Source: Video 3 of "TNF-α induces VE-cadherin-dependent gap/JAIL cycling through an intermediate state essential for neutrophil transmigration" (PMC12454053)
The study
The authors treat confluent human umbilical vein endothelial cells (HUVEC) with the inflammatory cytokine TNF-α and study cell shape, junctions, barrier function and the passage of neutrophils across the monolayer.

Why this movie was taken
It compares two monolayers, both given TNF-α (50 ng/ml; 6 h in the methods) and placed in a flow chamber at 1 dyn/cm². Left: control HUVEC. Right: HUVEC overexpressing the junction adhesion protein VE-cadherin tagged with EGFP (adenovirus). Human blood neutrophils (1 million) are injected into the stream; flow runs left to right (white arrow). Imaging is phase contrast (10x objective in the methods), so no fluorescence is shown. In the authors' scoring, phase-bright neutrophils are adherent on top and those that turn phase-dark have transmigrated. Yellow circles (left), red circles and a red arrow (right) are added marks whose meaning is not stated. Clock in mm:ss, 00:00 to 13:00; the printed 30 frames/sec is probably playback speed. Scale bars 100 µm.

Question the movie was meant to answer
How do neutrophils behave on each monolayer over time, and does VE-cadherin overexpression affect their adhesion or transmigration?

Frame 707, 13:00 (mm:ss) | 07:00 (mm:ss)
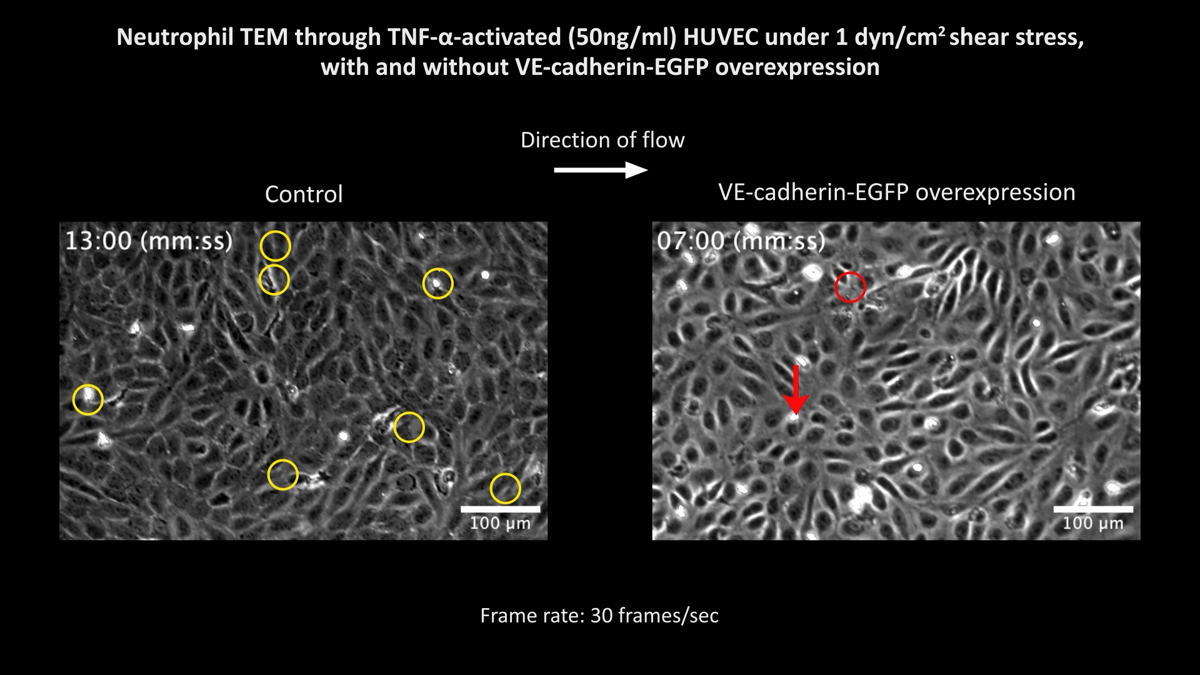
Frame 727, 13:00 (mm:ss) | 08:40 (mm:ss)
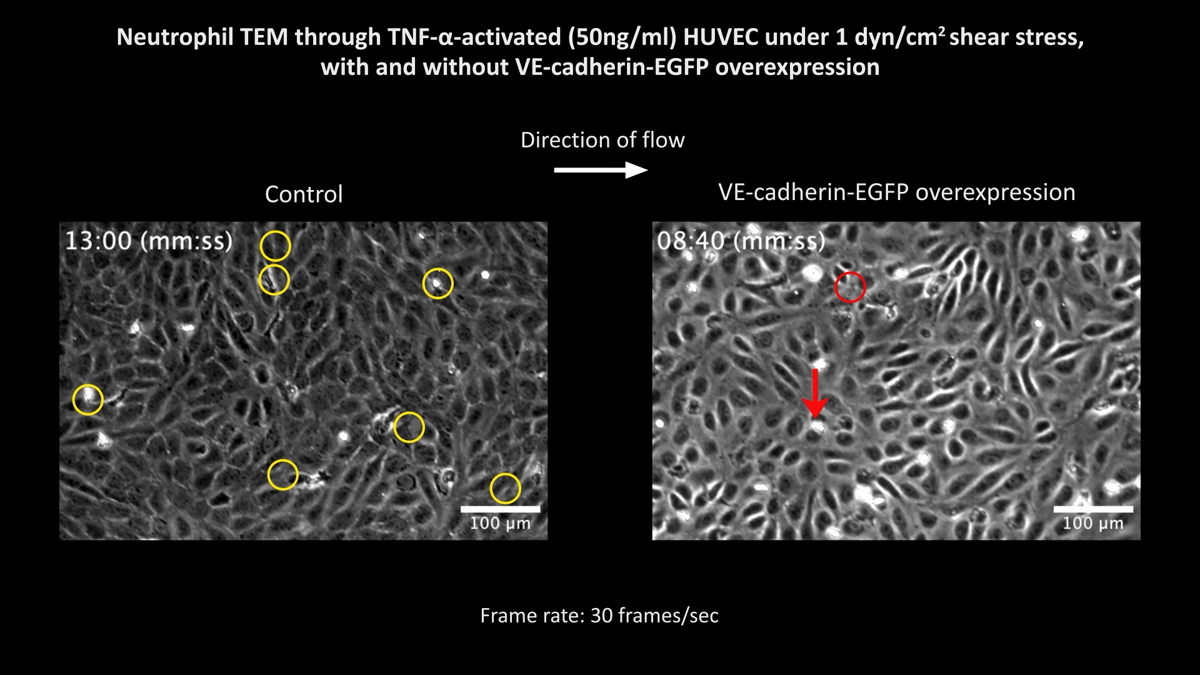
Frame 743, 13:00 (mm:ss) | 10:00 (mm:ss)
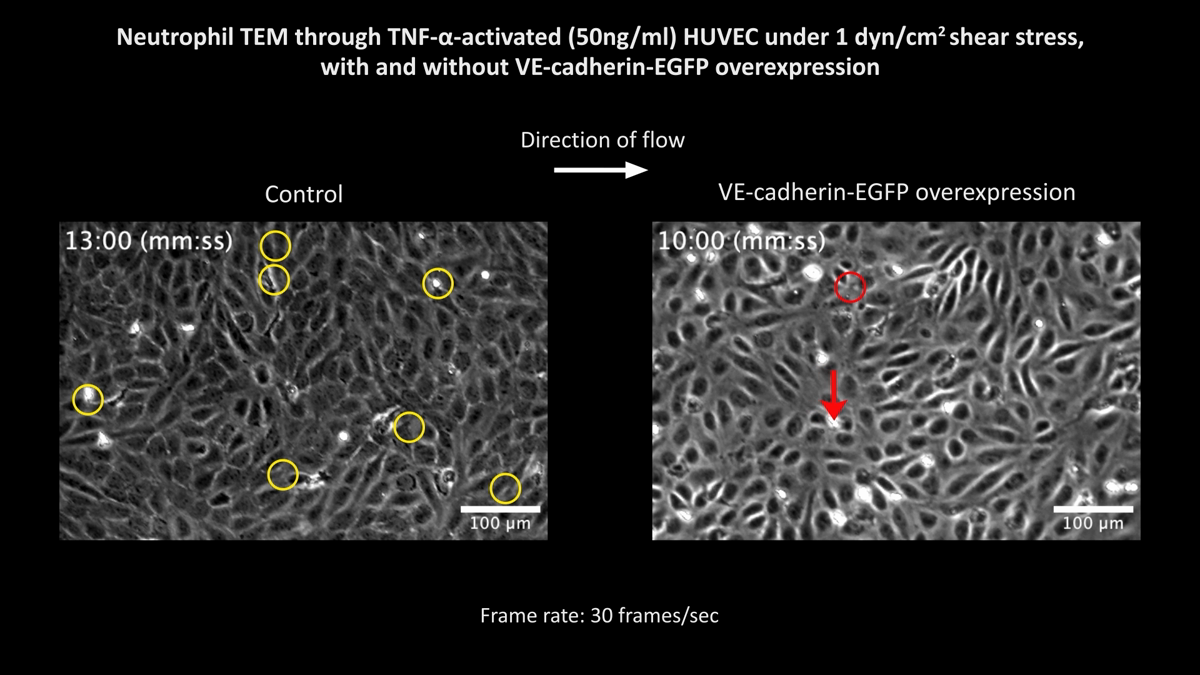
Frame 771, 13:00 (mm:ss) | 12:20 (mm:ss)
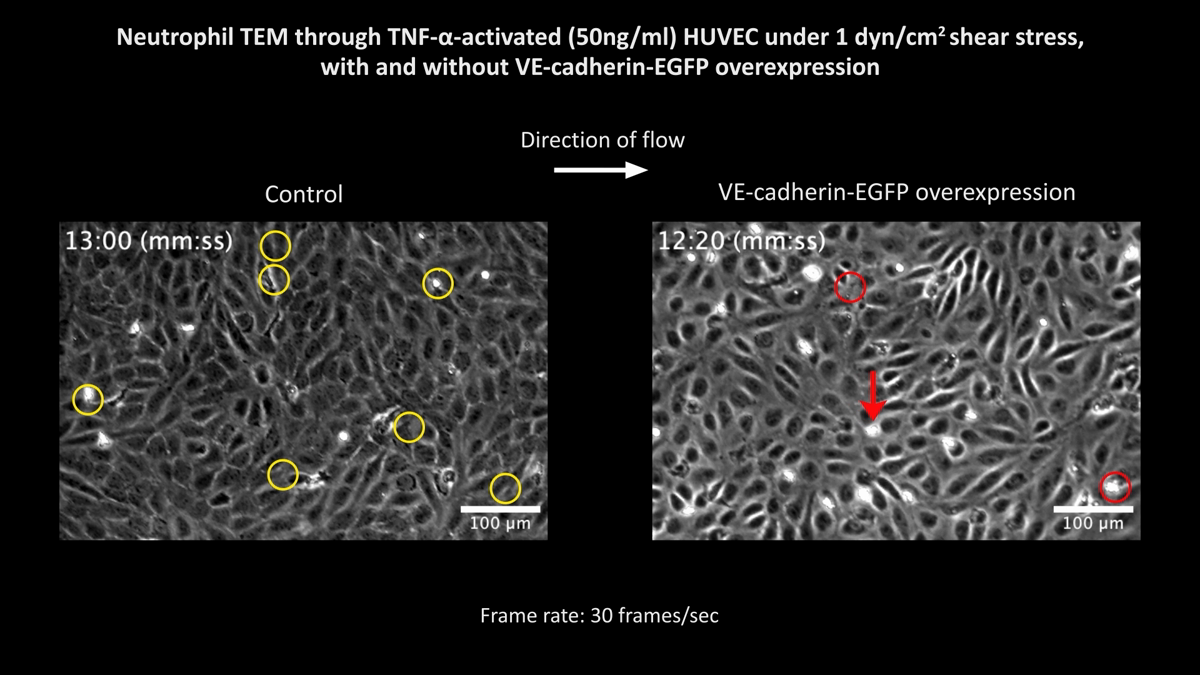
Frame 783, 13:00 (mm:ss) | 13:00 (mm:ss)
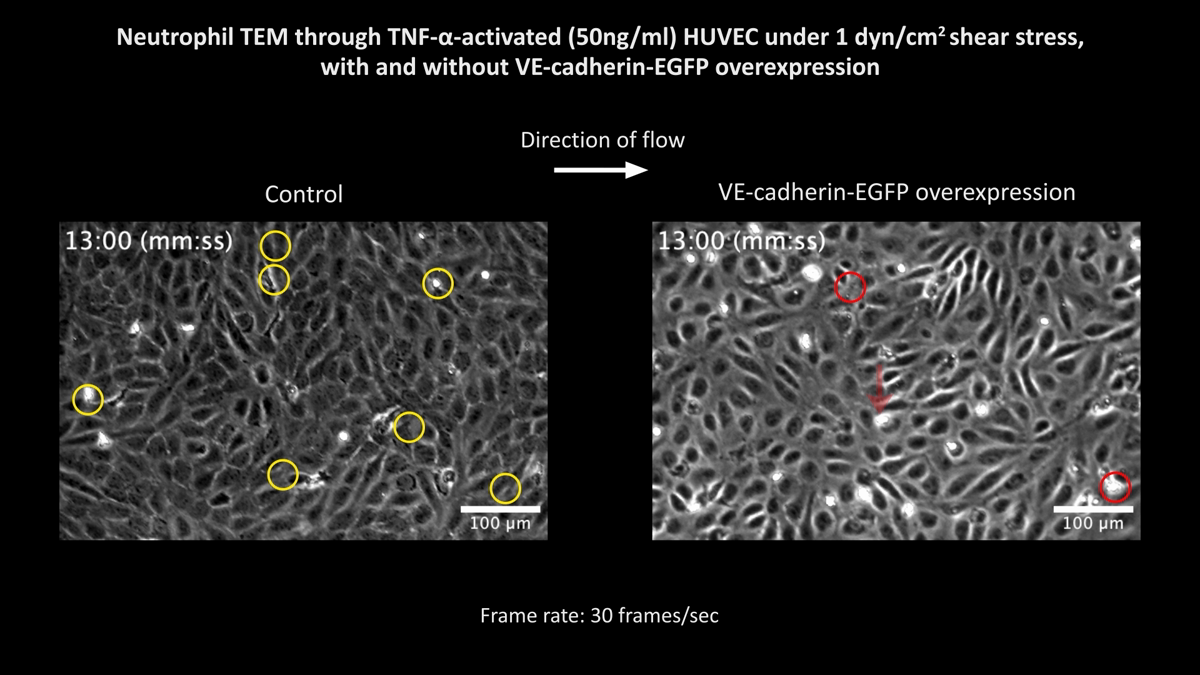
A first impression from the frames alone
Reversible shrinking and dimming of neutrophils on the reinforced sheet, possibly aborted exit attempts. Frames: the arrowed cell's bright area shrinks at about 09:50-10:00, it jumps about 30 µm downstream in 10 s at about 10:20, then its bright area enlarges, shrinks and recovers. Another cell shrinks for a few frames and recovers before 07:00. The first control crossings darken without such recovery. Established: neutrophils probe junctions with protrusions and can retract. Inference: repeated partial insertion followed by withdrawal would mean the block acts after an exit attempt begins, not only on finding a site. Shape change on top or focus could give the same dimming.

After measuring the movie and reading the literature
Crawling neutrophils round up; failed exits unproven
One tracked white blood cell on the reinforced vessel-wall layer, and several neighbours, shrink and re-expand as bright spots but nearly always keep a bright core, which fits shape change on top of the layer; whether any cell pushed partly through and pulled back cannot be seen in this movie.

The decisive test, whether any part of a neutrophil lies below the junction, cannot be run on this movie: it is 10x phase contrast with no depth and no VE-cadherin signal. What can be tested is whether shrinking cells pass through the phase-dark state that marks crossing.

The arrowed neutrophil does shrink and recover. Its bright area falls from 105 to 55 px at 09:50, partly recovers, and later swings between 58 and 139 px; the cell moves 30.3 um between 10:20 and 10:30. The arrow leads it by one image. It does not lose its bright phase: with the metric used for crossings, its core is at least 28 px in 56 of 56 images. Its small states overlap in size with three freshly attached round control cells.

Crossing looks different in most cases. At 6 of 8 measurable circled sites the bright core falls to about 0-5 px by the end. One site brightens again, which I attribute to a new arrival, and one is unfinished. Two crossings rebound briefly on the way: the red-circled cell goes 17 to 53 px before vanishing. So brief brightness recovery is not proof of withdrawal, and a bright core does not exclude a small insertion.

Among neighbours on the VE-cadherin layer, 17 of 19 dips keep a core of at least 25 px; one exception is the cell that crosses and one is obscured by a circle and another cell. Thus none of 18 non-crossing dips shows a verified dark stage with recovery. One result goes against a plain dismissal. Raw rates do not differ clearly from control (p 0.20-1.0), but only 2 of 5 control dips were bright surface cells, giving 2 in 61 cell-minutes against 17 in 120. This post hoc sort, in one field each with differently scaled panels, suggests more shape change on the VE-cadherin layer. Longer crawling on top would explain it as well as failed exits would (inference).

The best reading is crawling shape change on top, plus one downstream slip (about 78%, inferred). The cause is untested, and the claim covers only these cells.

The nearest paper I opened is the source. It says neutrophils on this layer pass several junctions, probe and largely find no exit (Fig. 5d, Supplementary Fig. S4c, Video 4). Fig. 4 and the Supplementary Fig. S1 text concern the endothelium. Shrinking and withdrawal are not described in what I read. What is left is a small, single-field measurement; confocal stacks with labelled junctions would be needed.

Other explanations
1) Partial insertion then withdrawal, about 12%. For: dips in surface cells are more frequent on the VE-cadherin layer after sorting; early crossing can look only slightly darker. Against: 0 of 18 non-crossing dips showed a verified phase-dark stage with recovery (17 kept a core of at least 25 px, 1 obscured). 2) Measurement or overlay artefact as sole cause, about 7%: saturation, background-dependent threshold (area vs underlying brightness rho 0.19-0.35 in both panels), arrow overlap up to 19%, segmentation splitting (R28, 17 px area with 55 px core); but unmarked cells visibly change shape. 3) Focus or lamp change as sole cause, about 3%: sharpness varies 306-431, but frame-mean area change on the right has SD 0.11 only (0.26 on the left, where few cells remain). Separately, replacement of the arrowed cell by another at the 30 um jump is not excluded at 10 s sampling (about 10%); it affects only the jump.

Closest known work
Nearest, opened: PMC12454053 (the source): crawling and probing over several junctions without exit on the same kind of layer. Left as new: only a measured fluctuation of bright area in one field, with no mechanism. Opened by keyword only: PMC11196655 (VE-cadherin-alpha-catenin fusion blocks extravasation in several mouse tissues, abstract; no withdrawal passage found by keyword), PMC8437435 (neutrophils exit at junctional membrane protrusions; concerns site choice), PMC12053001 (EPLIN and neutrophil TEM; the usual capture, spreading, crawling sequence). Abstracts only: PMC8202084, PMC7005776 (neutrophil crawling and spreading). From memory, untested: lymphocyte probing with invasive podosomes. The keyword readings do not prove absence.

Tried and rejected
First MAD-scaled threshold exceeded saturation on the right panel; replaced. Raw rate difference 18 vs 3 was not significant at three thresholds, but sorting dips by cell type restored a difference (17 vs 2), so my earlier statement that control is similar is withdrawn. My earlier statement that crossing cells darken for good without rebound is also narrowed: 2 sites rebound briefly. The second red circle could not be measured (baseline already bright there). Idea that only the arrow jumped: rejected. Stage drift: at most 0.3 px.

